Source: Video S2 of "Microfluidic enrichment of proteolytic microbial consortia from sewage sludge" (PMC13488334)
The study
The authors enclose single microbial cells from sewage sludge in gelatin droplets in oil, let each grow into a clonal culture, and look for cultures that secrete proteases. Proteases break down gelatin, which can turn a droplet from solid to liquid and make it more deformable.

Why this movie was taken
It shows droplets in the deformability-based passive droplet sorter (DPDS), where oil carries them against a microbarrier. The droplets (about 100 pL; about 0.2 cells per droplet at loading) were made with 7.5% gelatin in half-strength LB and incubated at 40°C for 96 h; sorting was at about 20°C. A droplet may be empty or hold a non-proteolytic or proteolytic culture. The images are greyscale and label-free, in a single panel; no dye reports growth or protease activity. Oil flows from left to right. No clock or scale bar is visible in the frames supplied, and the frame rate is not known here. About half of the file's frames are repeats.

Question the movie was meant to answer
How do individual droplets behave and what paths do they take when they meet the microbarrier, and does this differ between droplets?

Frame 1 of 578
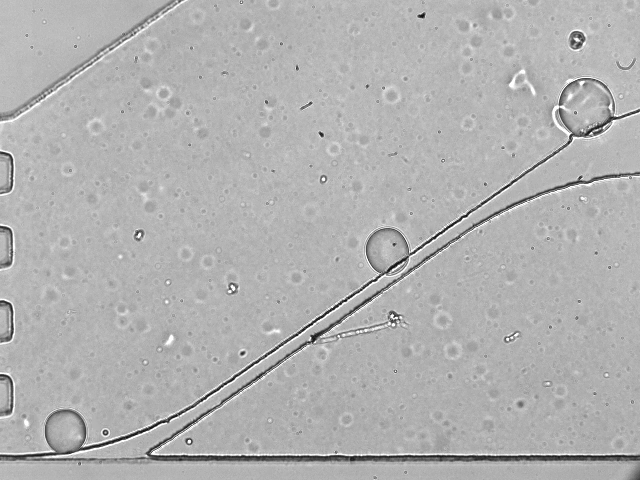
Each gelatin droplet is a tiny culture vessel. At about 0.2 cells per droplet most start empty, and an occupied one usually holds the descendants of a single sludge microbe. Gelatin melts during incubation at 40°C, so growth alone need not alter its stiffness. On cooling to about 20°C, intact collagen-derived chains re-form triple-helix junctions and the droplet sets to an elastic gel. If a culture has secreted enough protease, the chains are probably too short to rebuild that network, and the droplet stays liquid; porcine gelatin digested with the protease Alcalase likewise fails to gel (PMC13512025). The sorter turns this enzyme history into mechanics: oil presses each droplet against the oblique barrier, where a soft droplet should squeeze across while a stiff one should be guided along it.

Three droplets are now spread along the barrier. The one near its start and the one midway keep nearly circular outlines, the midway droplet overlapping the barrier edge only slightly, so neither shows strong deformation yet. The droplet farthest downstream is about 1.3 times as wide, so it may be two droplets merged, and it carries granular material at its margin that could be microbial growth, altered gel or debris; the bright outline around it belongs to the chip. Roundness cannot identify a gel, because surface tension also rounds liquid droplets, so no droplet's proteolytic state can be assigned from this frame.

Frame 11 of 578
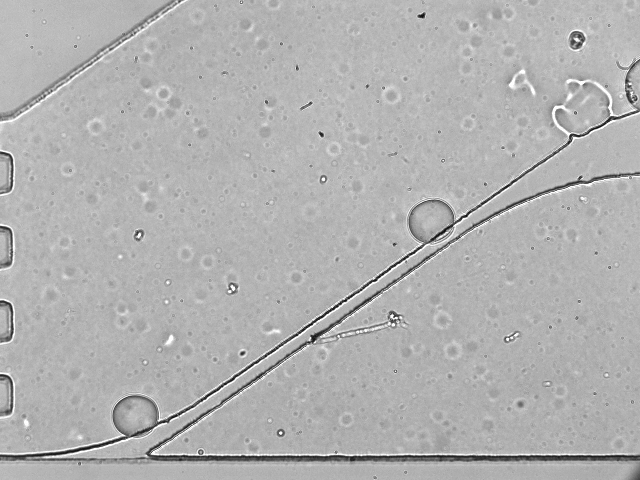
All three droplets are being guided along the barrier rather than squeezing through it. Each stays on the upstream side, overlaps the barrier edge only slightly and remains nearly round, as expected if its gelatin network still resists the oil's push. The paths fit the stiff, non-proteolytic outcome so far, but the two smaller droplets still have barrier ahead of them.

The larger droplet is leaving the view, and its granules give a mechanical clue. The cluster swings clockwise from the barrier side to the trailing rim while staying together, so the droplet appears to roll. Rolling as one body suits a set gel, although circulation inside a liquid droplet could also carry granules around. Its path says less about protease than the others do, because size alone can keep a droplet upstream: in earlier tests of this kind of sorter, many liquid droplets above 100 pL failed to cross (PMC11465220). The granules may be microbial aggregates or debris.

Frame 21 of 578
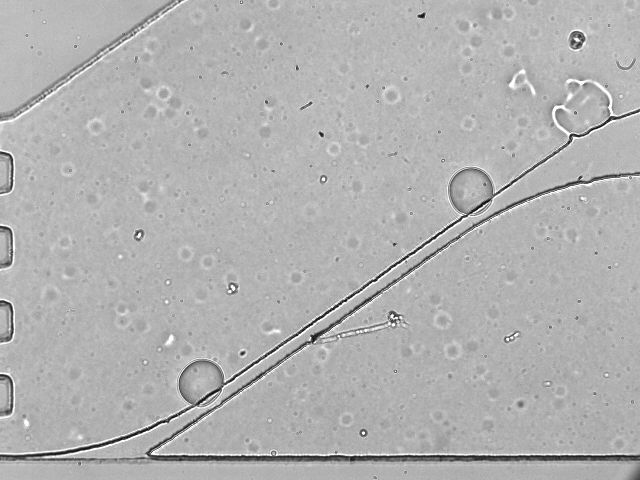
Both remaining droplets are still being guided along the barrier, so neither has become easy enough to deform to cross it under this oil push. Each advances on the upstream side, stays close to round and overlaps the edge only slightly, which fits a gelatin network that re-formed on cooling and was not extensively digested. The granular droplet has left view without crossing in the field.

The trailing droplet travels about half again as far as the leading one, but it slows as the barrier steepens. Local oil flow and barrier angle therefore probably explain the difference better than protease activity.

The specks and pale patches inside the leading droplet's outline are fixed on the chip and seen through it, so they are not evidence of colonies. An empty droplet and a sparse, non-proteolytic culture would look and travel alike here; the path reports mechanics, not growth.

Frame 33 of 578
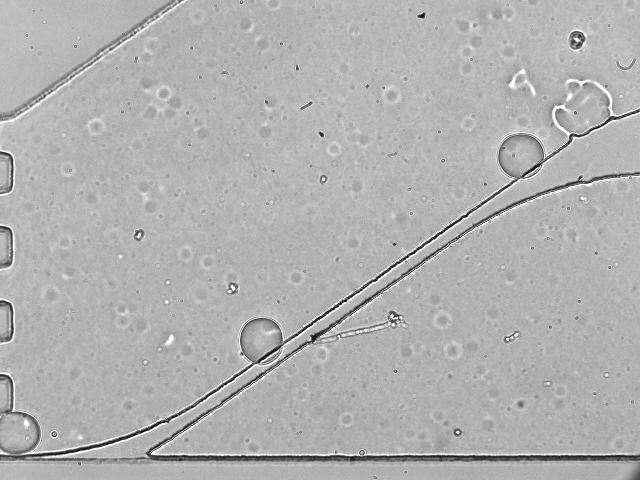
The oil is still steering the droplets along the barrier, and neither of the two already there has yielded enough to cross. Both advance steadily on the upstream side with only a slight overlap of the edge. The longer a droplet withstands this push, the better it fits a gelatin network that re-set on cooling, though this does not rule out partial digestion.

The trailing droplet now moves only about a fifth farther than the leader, down from half again as far, as it reaches the straight stretch where their paths have similar slopes. The narrowing gap supports local flow and barrier angle, rather than different protease histories, as the main cause of their speeds.

The dark speck that seems to pass through the trailing droplet is fixed on the chip, so it is not a colony. A third, similarly sized droplet enters at the barrier's start, nearly round; its mechanical test has barely begun, so its proteolytic state remains open.

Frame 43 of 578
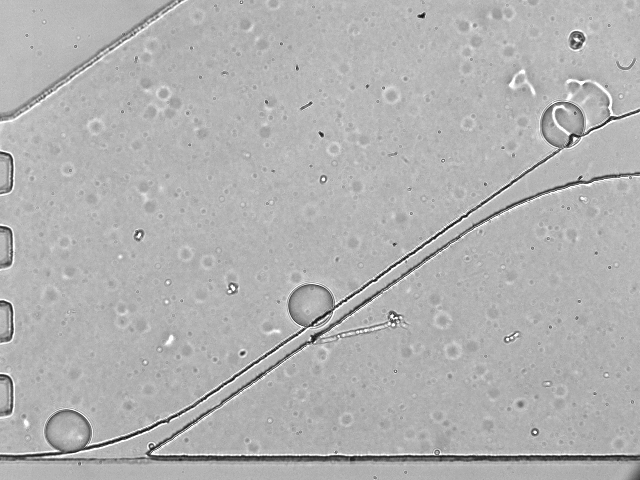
The oil still guides all three full-sized droplets along the upstream side, and none crosses. The midway droplet gives the most useful clue: it is slightly out of round, and its long axis turns from crosswise to the main flow to nearly along it, while the elongation stays small. This looks like a set gel with a slightly uneven shape rolling along the barrier. A soft droplet could instead be reshaped by local shear, so the re-set gelatin network is favoured, not proven.

The leader stays nearly round and keeps moving over the fixed bright structure without stalling; the loop inside its outline belongs to the chip, not to a colony. The midway droplet still travels about a fifth farther than the leader, so their speeds have stopped converging. Probably the leader sits in slower oil, because some oil drains across the barrier along the way. The newest droplet starts its climb slightly elongated along the flow. A tiny droplet just ahead of it slips across the barrier's start, as one small enough to fit the gap should whatever its gelatin state.

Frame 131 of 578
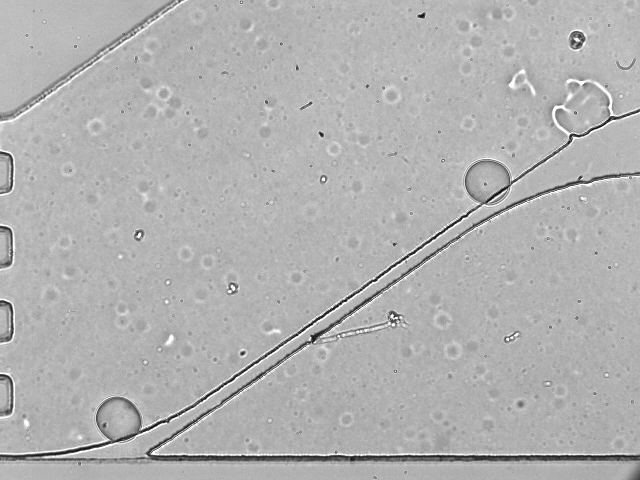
The re-set gelatin network still looks intact in every droplet now in view: none crosses, and the oil keeps guiding them along the upstream side. The earlier leader and midway droplets have both left past the end of the oblique stretch without squeezing through.

The droplet now high on the barrier, the newest one before, gives the best evidence. Its slight elongation turns clockwise again and again between along-flow and crosswise, about half a turn for each 1.4 half-circumferences travelled, so it rolls at roughly seven-tenths of the no-slip rate. A liquid drop in steady shear would be expected to hold a more constant tilt, so this strengthens the case for a solid gel, although partial digestion remains possible.

A new droplet enters elongated along the flow and is nearer round now. It carries a dark speck that travels with it and swings clockwise toward its trailing side as the long axis turns the same way, also consistent with rolling. The speck could be a microbial aggregate or debris, so growth and protease activity stay unresolved.

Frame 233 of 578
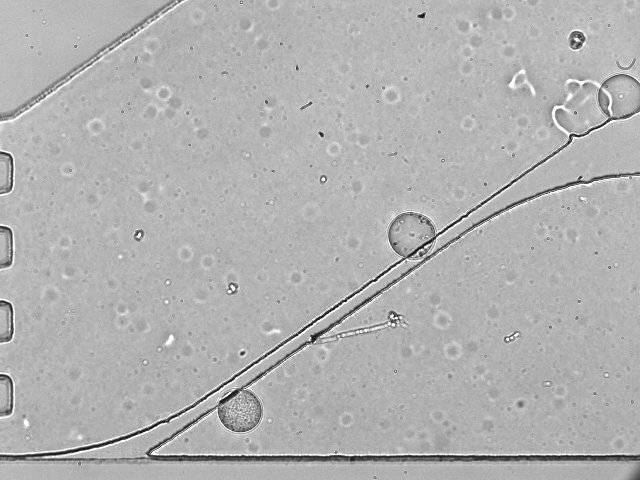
The sorter now separates two droplets that both appear to contain growth. The finely granular droplet, probably filled with a dense, dispersed culture, rides onto the barrier early in its climb, slows to less than half its speed and broadens by about a sixth as it squeezes through the shallow gap (about frames 217 to 234). It then returns to its entry size on the far side, where the oil carries it off much faster. This is the first full-sized crossing observed. Secreted protease has probably cut the gelatin chains too short to re-form the network on cooling, leaving the droplet liquid or very soft. Small size is an unlikely explanation, since it entered as wide as its neighbours.

Its approach already looked soft. The grains turn clockwise inside an outline whose long axis stays tilted near the barrier's slope instead of turning with them. In other systems, soft bodies in shear also circulate this way beneath a steady shape (PMC9576269).

The droplet ahead carries separate clumps, probably cell aggregates, yet stays upstream. Its clumps turn clockwise while largely keeping their arrangement, and its slightly uneven outline turns too, as expected of a rolling gel. Growth alone therefore does not seem to soften a droplet; gelatin breakdown would. The leader, clear except for the dark speck seen earlier, is also guided to the barrier's end. Protease activity remains inferred, since only texture and deformability are seen.

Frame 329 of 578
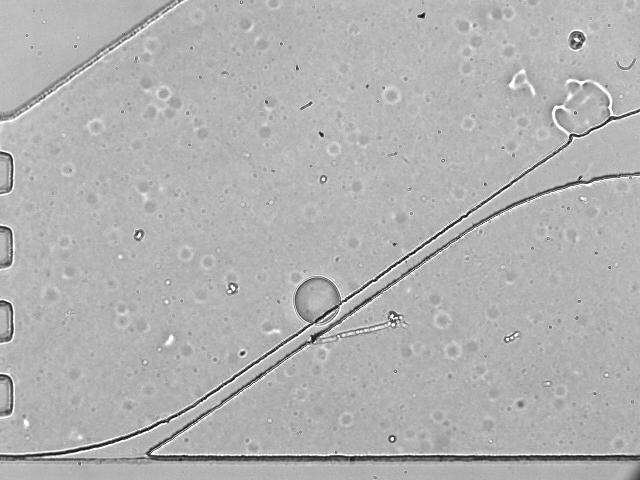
The clumped droplet has now passed the barrier's end without crossing, its clumps still turning together, so a visibly grown culture completes the path of a set gel. The granular droplet left on the far side, round again. Behind them, the set gelatin network is holding against the oil in a droplet that looks empty or only sparsely populated, the most common kind expected at 0.2 cells per droplet. Its interior is clear, and it has stayed upstream past the part of the climb where the granular droplet crossed. Droplets of similar size thus took different paths at the same place, which favours gelatin breakdown over size as the cause of that crossing.

The clear droplet entered more than a tenth longer than wide. Its long axis turns clockwise through more than a full turn as it climbs, while the elongation fades to a few percent. A freely liquid droplet would probably round up sooner and hold its tilt, so this looks like a viscoelastic gel rolling, with some slip, and slowly recovering from earlier squeezing. The dark speck and bright patch crossing its interior are fixed on the chip.

A much smaller droplet or particle passes the barrier's start and moves downstream. It probably fits through the gap, so its passage says nothing about protease.

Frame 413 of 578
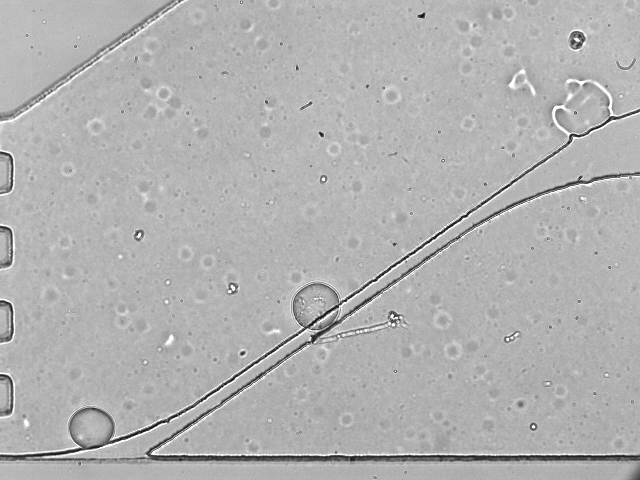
A droplet that probably contains growth is resisting the sorter as the clear one did, so visible growth again appears separable from gelatin softening. Its granules travel with it, unlike the chip's dark speck and bright patch, and are probably cell aggregates, although sludge debris is possible. It has climbed past the region where the densely granular droplet crossed, yet remains upstream and nearly round. The granule pattern turns clockwise as a whole, at about seven-tenths of the no-slip rate, and the slight elongation turns with it, so the granules are probably held in a rolling gel rather than stirred by internal flow.

It sits somewhat deeper over the barrier edge than the clear droplet just ahead did at this point, but no deeper than one earlier clear droplet. It is also slightly wider, so this depth is weak evidence for limited proteolysis. A tiny droplet at its leading rim separates early in the climb and slips across the barrier, as its size allows.

The clear droplet has meanwhile reached the barrier's end and left still upstream, completing the path expected of an intact gelatin network. A new clear droplet, slightly flattened across its height, is just starting its test.

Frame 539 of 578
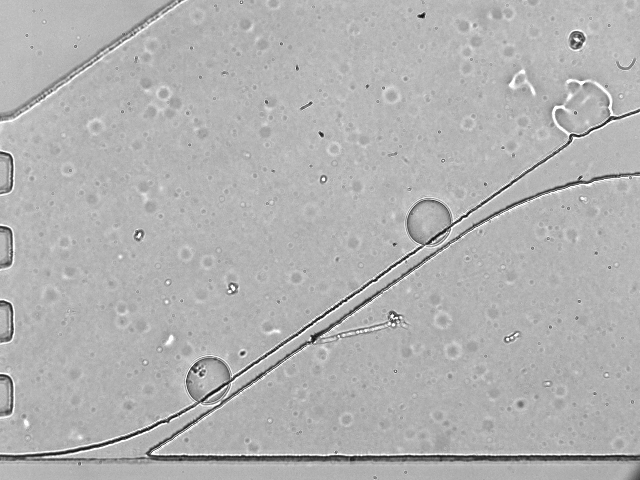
Gelatin in the newest droplet appears to have re-set despite probable microbial growth inside it. Its dark clumps, likely cell aggregates, sweep clockwise through almost a full turn, keeping close together, while the droplet advances about 1.2 times its circumference. The slightly uneven outline turns with them. A gel that traps the cells and rolls with some slip explains this well; internal circulation in a liquid droplet should leave the outline's tilt steadier, so it is less likely but not excluded. The droplet stays upstream, though much of its climb is still ahead.

The earlier droplet with travelling granules has passed the barrier's end without crossing, so its deeper overlap did not become a crossing. A clear droplet behind it does the same. The next clear droplet, probably empty or sparsely populated, enters visibly elongated; its long axis makes about one turn as it climbs, and it is nearly round only toward mid-barrier, again suggesting slow viscoelastic recovery of a set network. Clumped growth and effective gelatin breakdown therefore still look separable, although weak protease activity could go undetected.

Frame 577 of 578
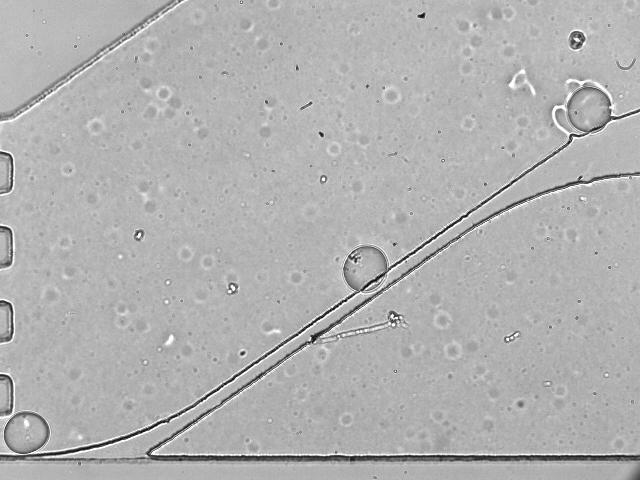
The gelatin around the clumped culture still behaves as a set gel, and its second turn strengthens that reading. The dark clumps, probably cell aggregates, sweep clockwise through about one full turn and return to the upper, trailing rim still grouped, while the droplet advances about a third more than its circumference. The slightly uneven outline turns at the same pace. Cells locked in a network that rolls with some slip explain this best; circulation in a liquid droplet would probably have spread them and left the outline's tilt steady. The droplet has also climbed past where the densely granular one crossed, yet stays upstream and close to round.

The clear droplet ahead travels almost the same distance and reaches the barrier's end without crossing, so visible growth has no obvious effect on guidance or speed here. Another clear droplet enters, untested. The granular droplet remains the only full-sized one to cross, consistent with only some cultures liquefying gelatin; protease secretion is still inferred from mechanics.

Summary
The sorter reads a culture's enzyme history as mechanics. Gelatin melts at 40°C during growth and should re-set near 20°C unless secreted protease has cut its chains too short. Oil then presses each droplet against the oblique barrier: a set gel is guided along it, while a liquid or very soft droplet squeezes across. Times here are frame numbers only, since there is no clock.

Thirteen full-sized droplets appear. Three are on the barrier at frame 1, nine more come into view between about frames 29 and 502, and another arrives at about 571. Nine follow the barrier to its end and leave upstream, including three with obvious granules or clumps (gone by about frames 13, 283 and 496). One, densely granular, enters near frame 190 and crosses between about 217 and 234, slowing and broadening by about a sixth, then returning to its entry size. At the last frame one clear droplet is at the barrier's end, a clumped one is still climbing and one has just entered. Several tiny droplets also slip across the barrier, as their size allows.

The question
Droplets do differ. Most stay nearly round and follow the barrier on its upstream side; where their turning can be followed, contents and slightly uneven outline rotate together, at about six to seven tenths of the no-slip rate, as rolling gels should. The granular droplet behaves differently even before crossing: its contents turn while its long axis keeps a steady tilt, as in a liquid or very soft body. It crosses early in the climb, although its neighbours entered at similar size. Droplets with visible clumps are guided much like clear ones, so growth alone does not explain crossing.

The movie answers the question of paths clearly, but with only one full-sized crossing. It answers the cause only partly: gelatin breakdown is the best explanation, but protease was not measured.

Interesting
1. The crossing culture is dense and dispersed, while the guided ones look clumped or sparse. In the companion movie (Video S1), the one strongly stretched droplet likewise holds filaments spread through much of it, while the rounder occupied ones hold compact clumps. A proteolytic culture may grow denser by feeding on gelatin peptides, or liquefied gelatin may let cells disperse. Confidence is low, from two soft droplets. Test: image many droplets, score texture against path, and assay protease in each fraction.

2. About five of thirteen droplets hold obvious granules or clumps, against roughly 18% expected to be occupied at 0.2 cells per droplet; chance alone would give five or more in about 7% of such samples. Sludge flocs, debris, droplet merging or choice of the clip could contribute. The large granular droplet in frame 1 is about 1.3 times as wide as the others, roughly twice the volume if spherical, so it may be a merged pair; its size could also have kept it upstream. Confidence is low. Test: count hundreds of droplets with a DNA stain and sequence single droplets for clonality.

3. How deeply a guided droplet overlaps the barrier varies without crossing. The granular droplet at frame 413 sits deeper than most clear ones, but one earlier clear droplet sits as deep. Weak proteolysis may soften some gels below the sorting threshold, although size or oil push could explain it. Confidence is low. Test: calibrate overlap and rolling with gelatin digested by graded protease doses.

